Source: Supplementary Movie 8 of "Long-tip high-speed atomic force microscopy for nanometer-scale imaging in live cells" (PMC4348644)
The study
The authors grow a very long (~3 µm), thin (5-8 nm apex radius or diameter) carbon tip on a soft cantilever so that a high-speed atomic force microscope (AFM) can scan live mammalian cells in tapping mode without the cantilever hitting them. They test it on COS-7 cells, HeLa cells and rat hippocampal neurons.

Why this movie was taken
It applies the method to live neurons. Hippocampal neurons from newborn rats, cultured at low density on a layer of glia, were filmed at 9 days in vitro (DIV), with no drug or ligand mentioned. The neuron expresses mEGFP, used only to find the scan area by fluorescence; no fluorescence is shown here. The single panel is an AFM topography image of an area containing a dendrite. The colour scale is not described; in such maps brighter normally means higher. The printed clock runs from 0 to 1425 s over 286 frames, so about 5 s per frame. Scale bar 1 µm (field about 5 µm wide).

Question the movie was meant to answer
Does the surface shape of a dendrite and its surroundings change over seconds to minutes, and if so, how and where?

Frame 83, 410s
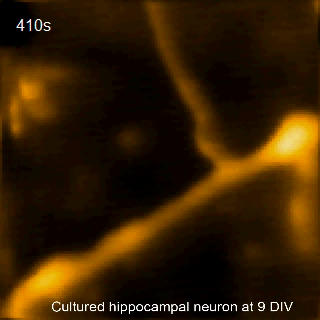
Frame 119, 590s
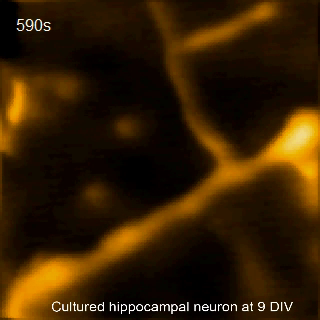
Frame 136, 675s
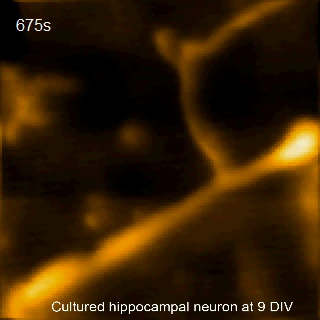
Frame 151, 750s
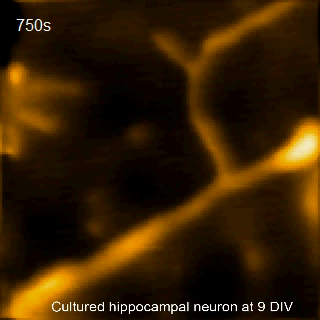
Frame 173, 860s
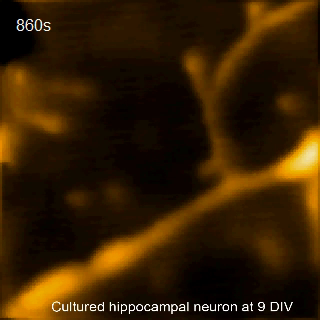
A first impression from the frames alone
Short-lived protrusions cluster beside the shaft bead and follow it when it moves. Seen: small protrusions rise and fail beside the bead at about 320-375 s, 605-620 s, 1095-1115 s, 1120-1165 s and 1225-1240 s, on either side of the shaft. After the bead runs at 1305-1320 s, a new protrusion appears by 1335 s beside its new stop, where the shaft had been smooth, and none is seen at the old site. That protrusion's root shifts toward the bead by 1380 s and slides back slightly as the bead creeps back. The notes treat these as separate failures and link only the last to the bead. Apart from this site, obvious shaft protrusions arise mainly at the filopodium's base. Inference: the bead may be an organelle, membrane store or actin focus that locally licenses protrusion. Established knowledge: mitochondria and actin patches are associated with filopodium initiation in axons. The count is small, and the bead's identity is unknown.

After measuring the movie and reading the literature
Dendrite nubs do not clearly follow moving bead
On one nerve-cell branch, only 3 of 7 small protrusions started close to a travelling bulge and 3 of 7 started almost a micrometre away, so the claim that protrusions follow the bulge is not supported; most started at one stretch of the branch instead.

What is missing comes first: there is one dendrite, seven onsets, no marker, and no comparable shaft in the two other neuron movies. Cause cannot be tested here.

A thin dendrite of a young hippocampal neuron carries a bright bulge, the bead. The first reader saw small protrusions rise and fail beside it, and a new one appear beside its new stop after it ran. The idea has precedent: stationary mitochondria and actin patches mark filopodium sites in axons. I straightened the shaft in all 286 frames and followed ridge height and both flanks over time.

The ingredients are real. The bead appears near frame 47, drifts towards the lower-left swelling, and runs about 1.8 µm between frames 262 and 265. Nubs stand well above noise.

The link is not supported. Three of 7 onsets lie within 0.3 µm of the bead and 3 of 7 lie 0.80-0.97 µm away. The decisive case is the protrusion after the run. When it appears at 1335 s the bead is 0.95 µm further along, and the nub stands on a separate small hump. At 1355 s its root jumps 0.30 µm in the same frame as a brief bead excursion; the bead leaves again and settles nearby later. That coincidence is single. Onsets are not clearly closer to the bead than random placement (p = 0.09-0.13), and shuffling bead positions gives p = 0.21, though a simulated close follower is reliably detected. Results favouring the link are the pre-run episodes (p = 0.045) and a post-hoc scoring in which the bead leaves a piece at the hump (p = 0.02-0.03).

A better, still modest, reading is a favoured stretch of shaft. Five of 7 onsets fall within 20 px, 0.31 µm (scan p = 0.02). When the bead was away from that stretch, 4 of 5 onsets were there and 1 of 5 was on the bead. Counting separate episodes leaves about 2 of 3. Measured from the moving filopodium base, the 20-px cluster loses significance (4 of 7, p = 0.17), although 6 of 7 lie within 30 px (p = 0.008). A weak thickening sits there before the bead arrives and while it is elsewhere. It may be a dendritic node, as in Galic 2014, or a crossing over a knobby glial feature, since knobs appear beside it. Both are inference.

The paper reports rapid filopodia here; Figure 5 shows the bead and a nub unmarked.

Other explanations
1. Bead-linked licensing, the reader's view (about 12%). For: P1, P2 and P6 (3 of 7) start within 0.3 µm; pre-run episodes p = 0.045; P7's root steps in the same frame as a bead excursion. Against: P4, P5 and P7 (3 of 7) start 0.80-0.97 µm away; shuffle p = 0.21. P1 and P2 do not discriminate, because the bead then lay next to the site.

2. The bead split and left a piece at s 158, beside which P7 arose (about 10%). For: hump contrast rose from 57-87 to 118, and excess at s 135-180 rose from about 3100 to 3800-4300; p = 0.018-0.034 with this scoring. Against: a hump was already there, most of the excess moved on, and the scoring was chosen afterwards; P4 and P5 stay distant.

3. Substrate knobs or glial microvilli touching the shaft (about 13% as the main explanation; likely for some). For: knobs separate from the shaft beside the same stretch at frames 238-240 and 249-254; P6 begins as a streak from the upper left at frames 241-242. Against: P7 is a stalk rooted in the shaft for 19 frames.

4. Chance placement of 5-7 events (about 10%). For: few, dependent events; see the base-relative result. Against: scan p = 0.02-0.04 at 20 px.

5. Scan or tip artefact (about 5%). P4 is two frames long and line-like; the others last about 7-19 frames.

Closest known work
Nearest opened: PMC4381785 (Galic 2014; passages). Rat hippocampal dendritic nodes are thickened shaft regions with or without a filopodium, and actin patches preceded 89% of exploratory filopodia. Same: protrusions at a local shaft thickening. Differs: fluorescence with actin markers, many cells, no travelling bead. Left as new: only a label-free AFM example, in one dendrite, of nubs recurring at one stretch while a bead moves past; whether that stretch is such a node is untested.

PMC8899016 (passages): stationary mitochondria mark sites of axonal filopodia and branches; actin patches precede filopodia. Same idea as the reader's inference; differs: axons, identified organelles.

PMC4749546 (passages): mitochondria in retinal dendrites are enriched at synapses and, at maturity, branch points. Differs: no filopodium initiation in the passages read.

Not opened, abstracts only: PMC8916118 (axon branch areas concentrate organelles) and PMC10958033 (mitochondria stabilise rather than form axon branches).

The searches found no report of protrusions tracking a moving bead in AFM.

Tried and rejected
- Protrusion follows bead: placement, shuffle and random-time tests not significant for seven onsets; a simulated close follower was detected essentially every time.
- Two-piece bead: rescues the link only by post-hoc scoring.
- Registration to the filopodium base and left swelling: the site remains tighter than the bead (SD 22 and 20 against 40 px), but the 20-px cluster is no longer significant from the base (p = 0.17).
- Bead-absent and vacated-site controls: too few expected events.
- Up-band signal in frames 189-262 and down-band signal in 175-206 at s 105-120: mainly the bead's own width.
- Frames 159-171 at s about 214: a side branch of the filopodium arching down, not a shaft nub.
- Duplicates and saturation: not a cause.
- Other neuron movies: wrong geometry.

